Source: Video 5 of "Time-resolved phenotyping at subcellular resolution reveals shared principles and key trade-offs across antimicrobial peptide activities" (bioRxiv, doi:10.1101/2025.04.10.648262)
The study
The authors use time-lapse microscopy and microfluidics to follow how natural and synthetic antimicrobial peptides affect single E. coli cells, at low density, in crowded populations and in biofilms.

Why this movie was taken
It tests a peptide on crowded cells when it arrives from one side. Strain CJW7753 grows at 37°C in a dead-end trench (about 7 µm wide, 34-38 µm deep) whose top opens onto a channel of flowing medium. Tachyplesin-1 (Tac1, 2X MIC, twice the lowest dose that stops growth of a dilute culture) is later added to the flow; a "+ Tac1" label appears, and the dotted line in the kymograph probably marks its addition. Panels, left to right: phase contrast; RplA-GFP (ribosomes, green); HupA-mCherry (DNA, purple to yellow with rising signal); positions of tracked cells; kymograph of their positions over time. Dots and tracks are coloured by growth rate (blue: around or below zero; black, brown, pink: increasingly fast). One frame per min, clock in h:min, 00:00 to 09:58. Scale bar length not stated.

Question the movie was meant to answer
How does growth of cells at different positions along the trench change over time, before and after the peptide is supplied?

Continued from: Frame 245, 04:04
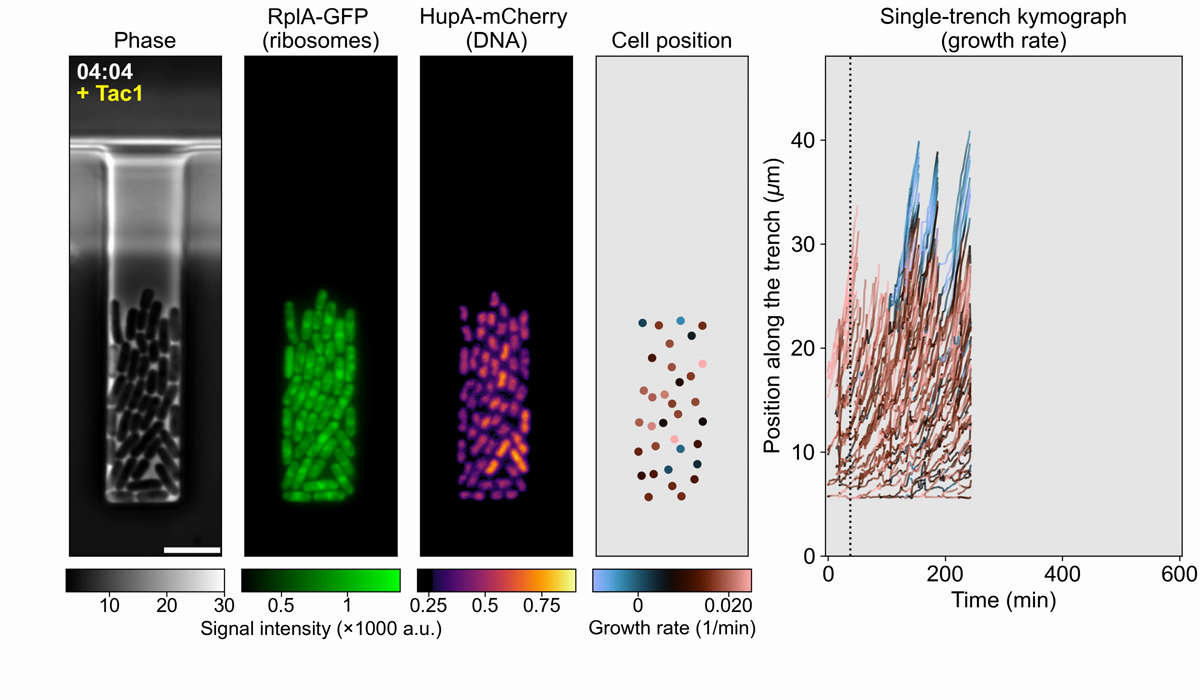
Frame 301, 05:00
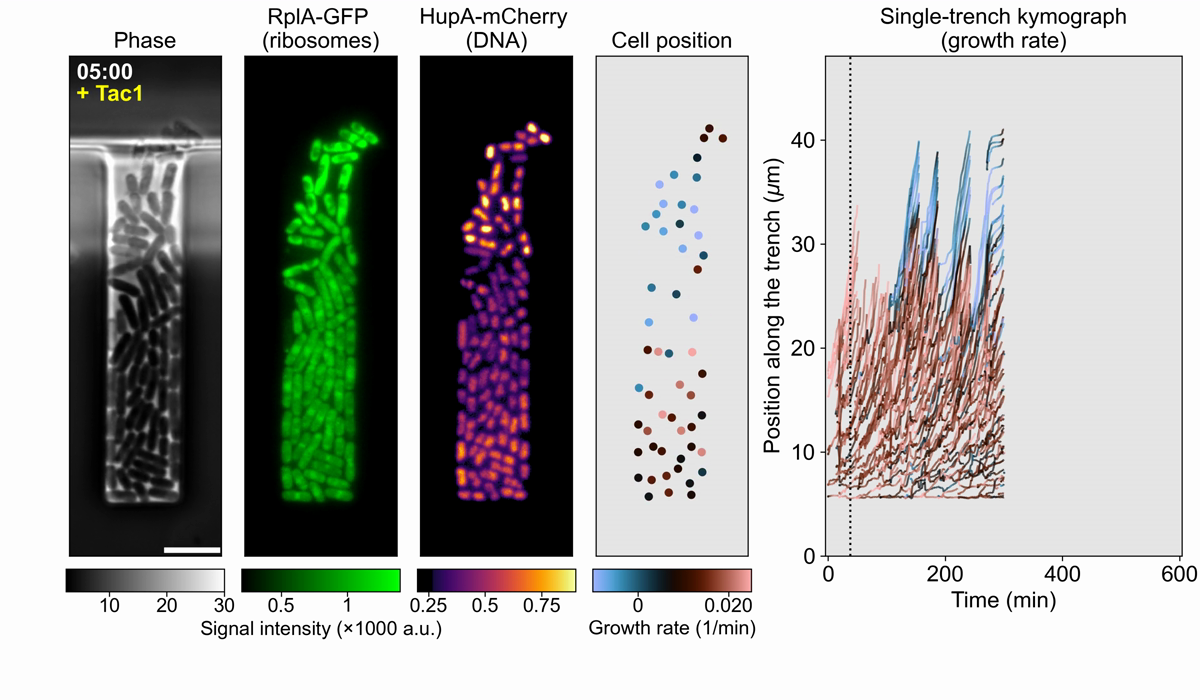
The population forms a fourth arrested cap, this time as a loose strand rather than a plug. Front cells are at or below zero growth, with bright HupA-mCherry, by 04:13. The interior then drives a narrow file of them along one wall to the mouth by 04:32, leaving gaps beside it that growing cells largely fill by 05:00. The tip enters the channel by 04:41 and bends along it, yet is still attached at 05:00, whereas the third cap was shed soon after protruding. Cell-cell adhesion probably helps hold the strand, whether or not Tac1 promotes it.

The arrested wall-side cell meanwhile loses most of its RplA-GFP, gradually from about 04:05 to 04:30, but keeps moderate HupA-mCherry along its length. It probably leaks or degrades its ribosomes, about an hour after its growth stopped, while cells touching it keep growing.

By 05:00 near-zero or negative growth reaches cells about 15-18 µm behind the tip that were mostly still growing at 04:51. The sparse cap probably binds less peptide, or its cells are saturated, though mechanical jamming could also slow growth. These cells still have dim HupA-mCherry, again placing growth loss before nucleoid brightening.

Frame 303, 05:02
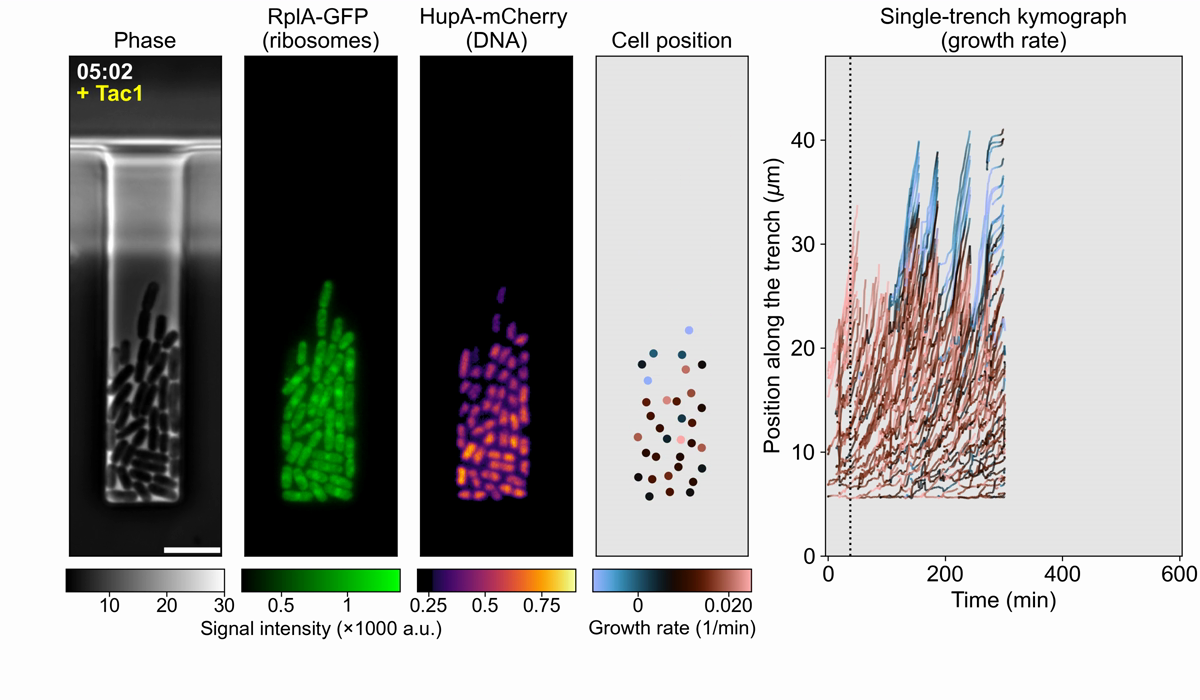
The population sheds its fourth arrested cap, this time in two steps. By 05:01 the strand, which had hung in the flow for about 20 minutes, is gone with the growing and newly slowed cells behind it. Several tilted rods remain scattered above the new front, intact, with RplA-GFP and dim paired nucleoids. By 05:02 most have gone or resettled, leaving a short file at the tip. Detachment of intact cells again fits better than lysis. Growth had been filling the gaps beside the strand, so pressure from behind probably helped break its hold, together with flow drag.

This loss comes about 58 minutes after the third, similar to the previous 55-minute interval, as expected if regrowth sets the pace.

Deeper cells loosen but mostly keep growing. A few near the new front read zero or negative, as some cells at similar depths already did before shedding, so fresh exposure need not explain them. No condensed cap has formed yet, so the reservoir of growing cells survives with its shield removed.

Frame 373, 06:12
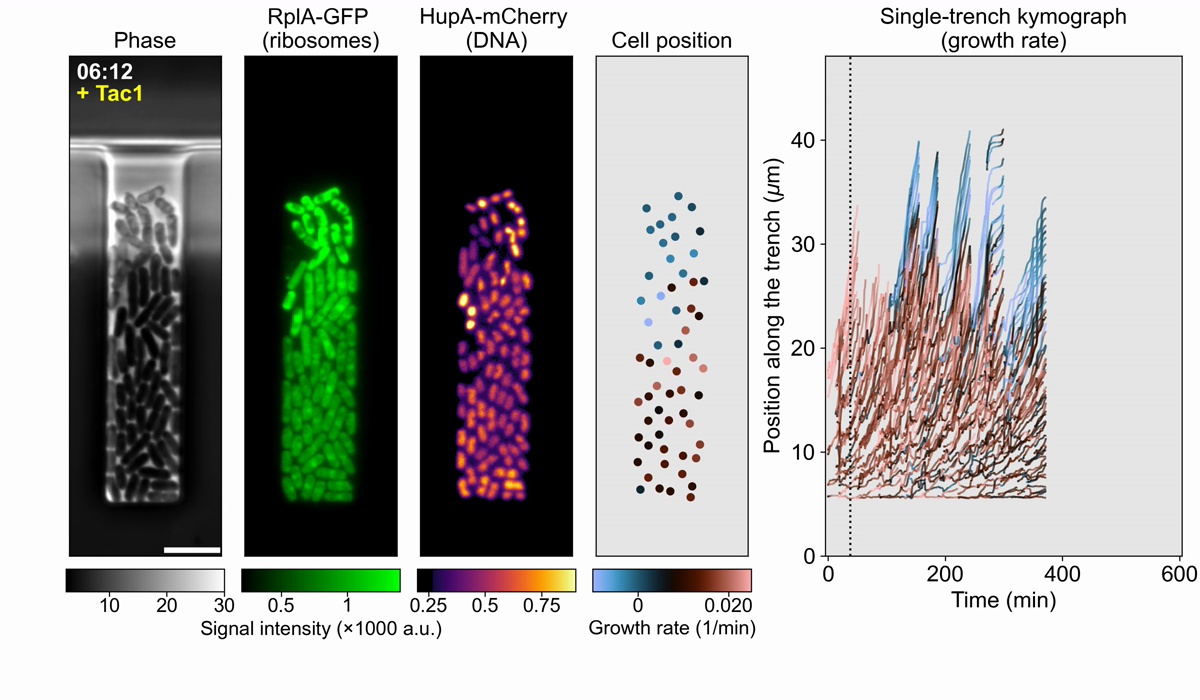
The population builds a fifth arrested cap and, after 70 minutes, has not yet shed it. Front cells shrink by 05:14, their HupA-mCherry intensifying through 05:25, then settle near zero growth by 06:12 without visible recovery. RplA-GFP keeps rising in most of the cap, whereas HupA-mCherry stays uneven, intense in some cells and dim in others, so nucleoid state varies even among arrested, ribosome-filled cells.

A few cells at one wall are different: pale in phase, with diffuse HupA-mCherry and almost no RplA-GFP. One had already lost its ribosome signal earlier. They ride outward in the cap as probably leaked cells that keep DNA.

The interior still supplies the push, with faster growers just behind the arrested cells. The front advances only about 0.2 µm per min and remains a few micrometres short of where earlier caps were shed. Repacking the loosened trench probably delayed the advance at first, and fewer fast growers may slow it too.

Arrest reaches several micrometres deeper along one wall, where stalled cells ride outward beside growing neighbours, some with very bright nucleoids. The gap beside them probably admitted more Tac1. Their persistence suggests the negative wall-side reading at 05:02 was real.

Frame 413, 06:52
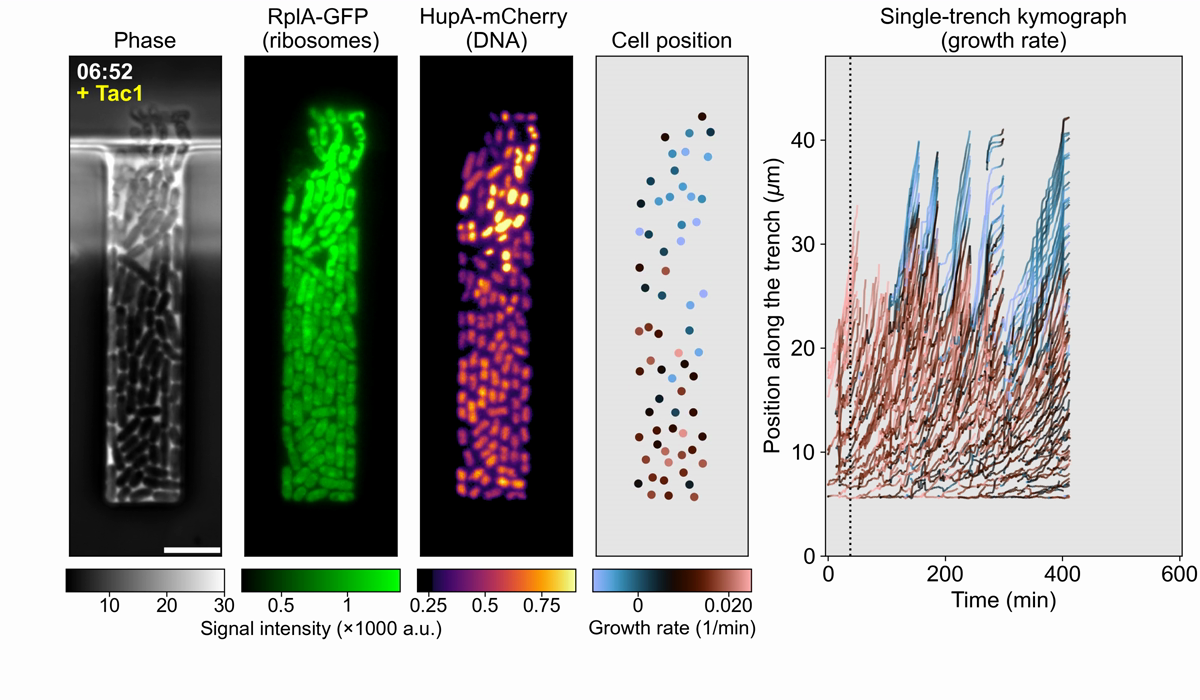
The interior pushes the fifth arrested cap through the trench mouth, but the advance then almost stops. The front gains about 7 µm by 06:45, whereas between 06:45 and 06:52 both tip and cap rear barely move. The cap is still attached at least 13 minutes after entering the channel. Near-zero or negative growth now reaches along one wall to more than 20 µm behind the tip, with few fast growers left behind the cap. The engine itself may therefore be weakening as Tac1 penetrates, although a jammed cap could also resist expansion and slow cells mechanically.

Newly arrested cells at the cap's rear develop very intense HupA-mCherry and bright RplA-GFP, while cells just behind remain dim, repeating the order of growth loss before nucleoid change. Tip cells keep their ribosomes.

The pale wall-side cells have been carried near the mouth, still with moderate, diffuse HupA-mCherry and little RplA-GFP. They stay attached to the cap, so losing the ribosome signal does not by itself release a cell, and such cells remain a small minority.

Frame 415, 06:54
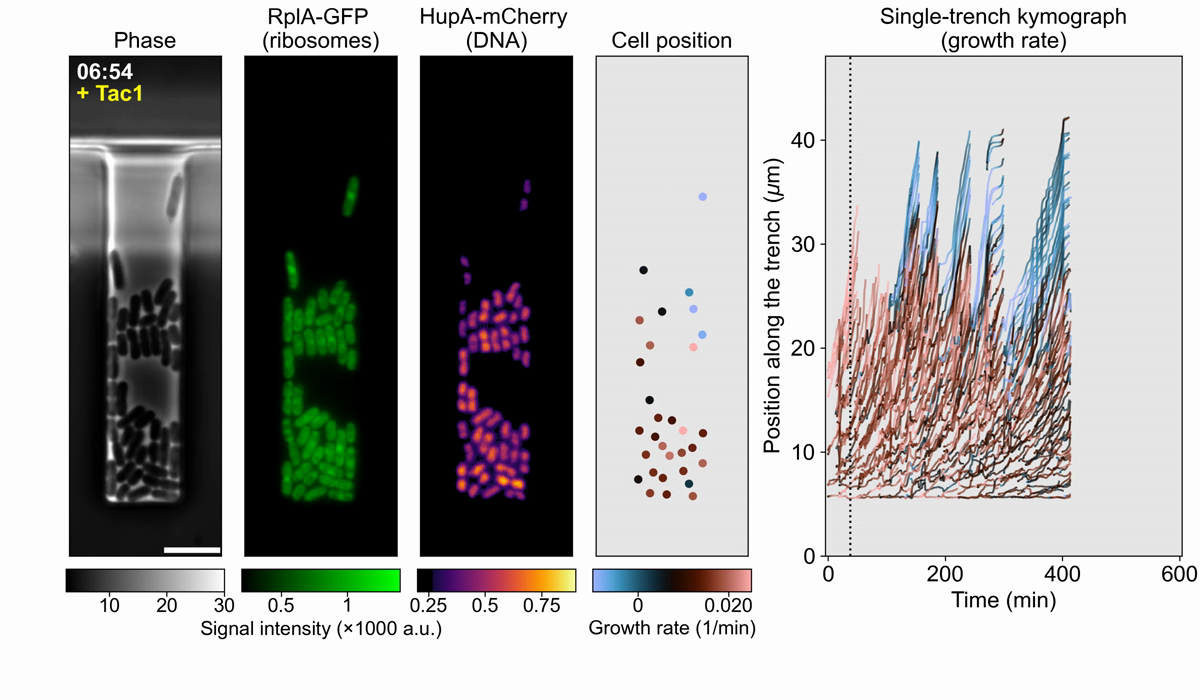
The population sheds its fifth arrested cap, and the remaining cells then begin to pull apart. By 06:53 everything in the outer 14 µm or so is gone, including the intensely HupA-mCherry-labelled cells. This comes about 112 minutes after the fourth loss, roughly twice the previous interval, which fits a weakening growth engine or a firmer hold on the cap.

By 06:54 most of the tilted cells left at the front have gone too, while a raft of aligned rods has moved outward about 3 µm, widening a gap between it and the deep reservoir. Growth would close such a gap, so flow or suction probably pulled the raft; its coherence supports side-by-side cohesion. One intact rod with ribosomes and paired nucleoids now lies near the mouth, again arguing for detachment rather than lysis.

Most reservoir cells still grow, whereas a few cells on the wall side that stalled earlier remain negative. The reservoir survives, now smaller and loosely covered.

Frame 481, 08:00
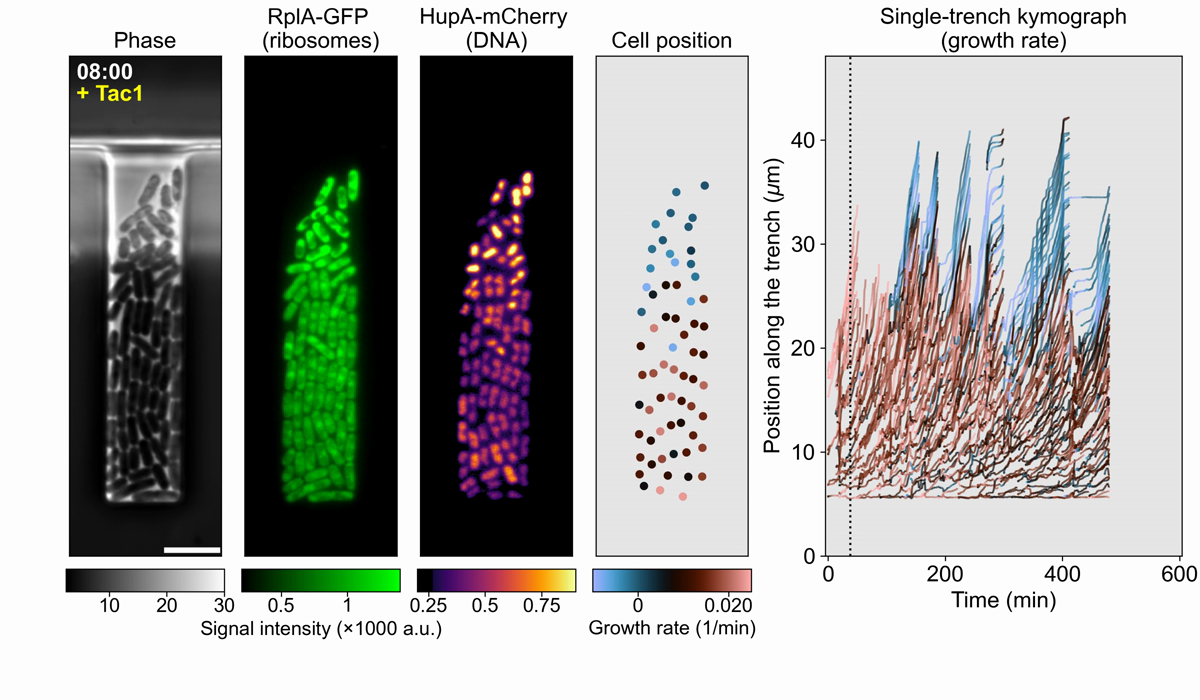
The population rebuilds from its deep reservoir and forms a sixth arrested cap, showing that its growth engine had not permanently failed. The raft breaks up between 06:55 and 07:00 and is no longer separate by 07:05; the gap closes faster than growth could manage, so some raft cells probably settled back. A few arrested stragglers hardly move until 07:27 while the packed interior fills in beneath them. The front then advances about 6 µm between 07:38 and 08:00, and the cap has not shed. This matches a 20 µm interior growing at about 0.013 per min. Fast growers return as HupA-mCherry dims in mid-trench, so earlier slowing was probably partly jamming.

The isolated rod near the mouth serves as an unshielded comparison. It stays lodged in place and is joined by a second rod at 06:57. Already shrinking, its HupA-mCherry roughly doubles, from dim to intense, within about 20 minutes, while RplA-GFP also rises and stays high for an hour. Cap cells follow the same course; some show ribosomes displaced around a bright nucleoid, supporting compaction.

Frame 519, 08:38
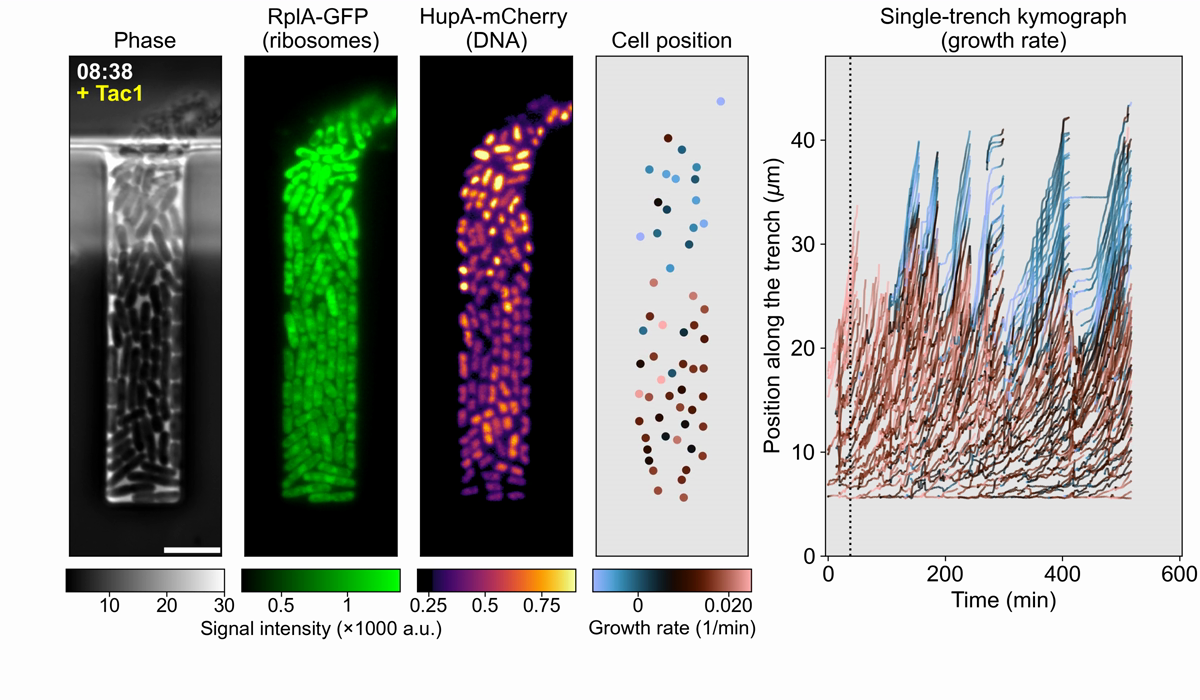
The growing interior pushes the sixth arrested cap through the mouth, and the cap holds together as it spills into the channel. The front reaches the mouth by about 08:13. By 08:32 the tip bends along the channel, probably under flow drag, and by 08:38 it forms a longer, partly out-of-focus strand that has not shed after roughly 20 minutes outside. As with the fourth cap, cell-cell adhesion or packing at the mouth must resist that drag.

Fast growers persist just behind the cap, where HupA-mCherry is mostly dim. The growth boundary stays about 12-14 µm inside the mouth even as cells move outward past it. Cells at the cap's rear, including two along one wall, develop bright nucleoids, so arrest seems tied to depth, as shielding predicts.

RplA-GFP becomes brightest in the packed cap near the mouth, through concentration or overlapping cells. A few positive readings there probably reflect tracking errors, not recovery. One slow cell among growers again suggests cell-to-cell variation.

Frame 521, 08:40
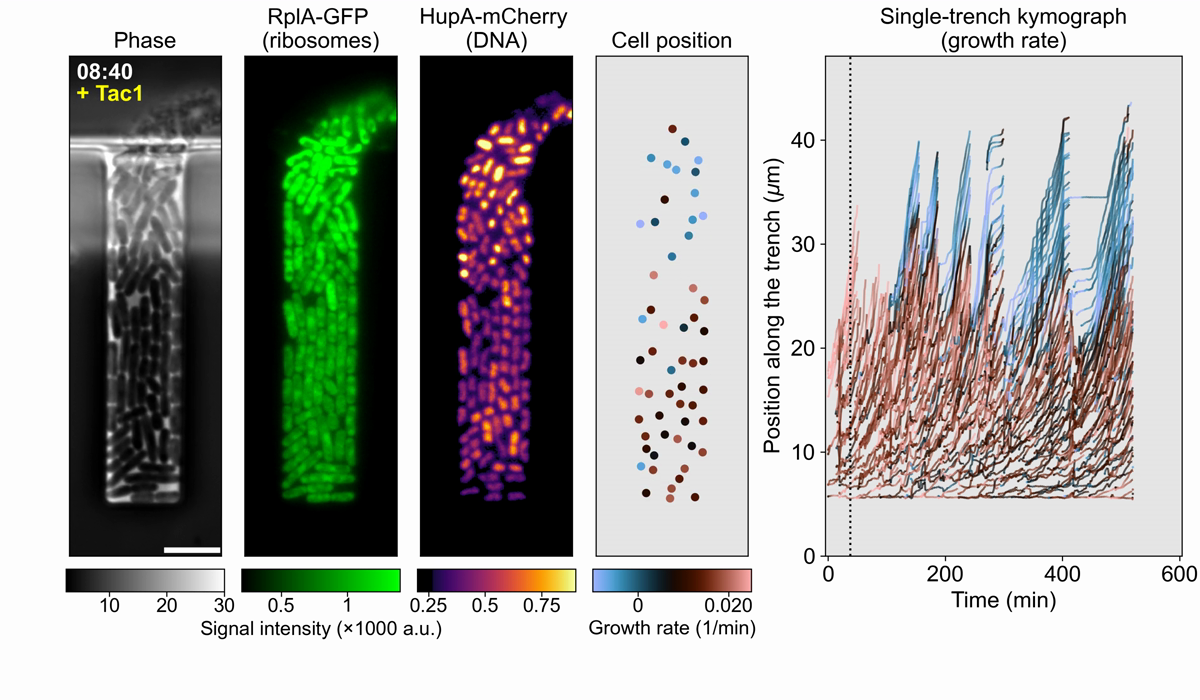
The sixth arrested cap stays attached and still rides outward on the growing interior, while a small gap opens beneath it. Outward speed rises smoothly with depth along the trench: about 0.1 µm per min near the closed end, 0.2 in the middle of the interior, and 0.3-0.4 from just below the arrest boundary through the cap. Summed growth of the cells beneath would supply nearly 0.3 µm per min, so growth accounts for most of the motion and flow drag need add little yet.

The gap, about 15 µm inside the mouth and close to the boundary between arrested and growing cells, roughly doubles in area between 08:39 and 08:40. Wall-side files move about 1 µm in two minutes while a central cell just below the gap hardly moves, so the files are sliding past one another. This may mark a weak contact, but larger gaps opened and closed here around 08:25 without a break.

A slow wall-side cell just below the gap goes from slightly to clearly negative growth. It was slowing before the gap widened, so new exposure cannot be the sole cause. Most interior cells keep growing.

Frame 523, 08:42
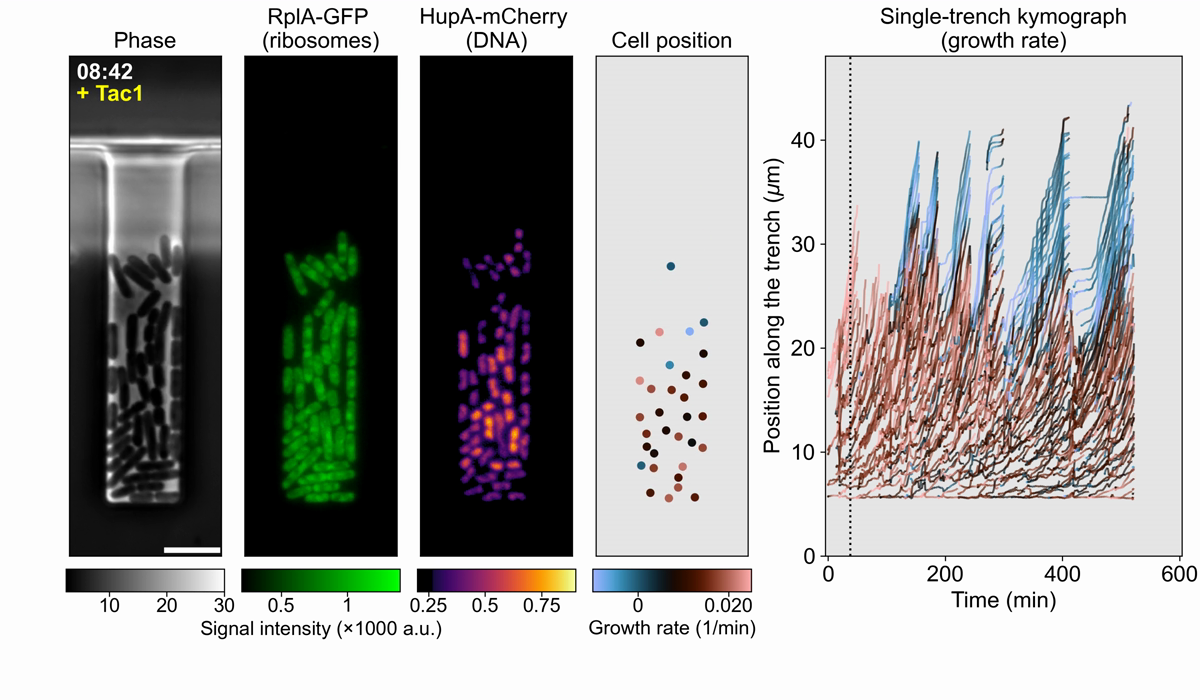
The population sheds its sixth arrested cap, about 109 minutes after the fifth. At 08:41 the strand was still attached and the cap still riding outward at about 0.25 µm per min, so the final failure takes under a minute. The whole layer with intense HupA-mCherry is lost, consistent with a break near the gap by the arrest boundary, although the disruption reaches further down.

A band of tilted rods now sits several micrometres above the aligned reservoir. Their dim, often paired nucleoids and moderate RplA-GFP match interior cells rather than the cap, so the departing mass probably dragged them outward and left them behind. Ribosome-filled survivors again favour detachment over lysis. Below them, the once-packed column has opened up, with spaces between rods, as some cells left and others spread.

Near the closed end, tracked cells hardly move and mostly keep growing, ready to refill the trench. A few near-zero or negative readings around the new front follow too closely on the displacement to show new Tac1 damage.

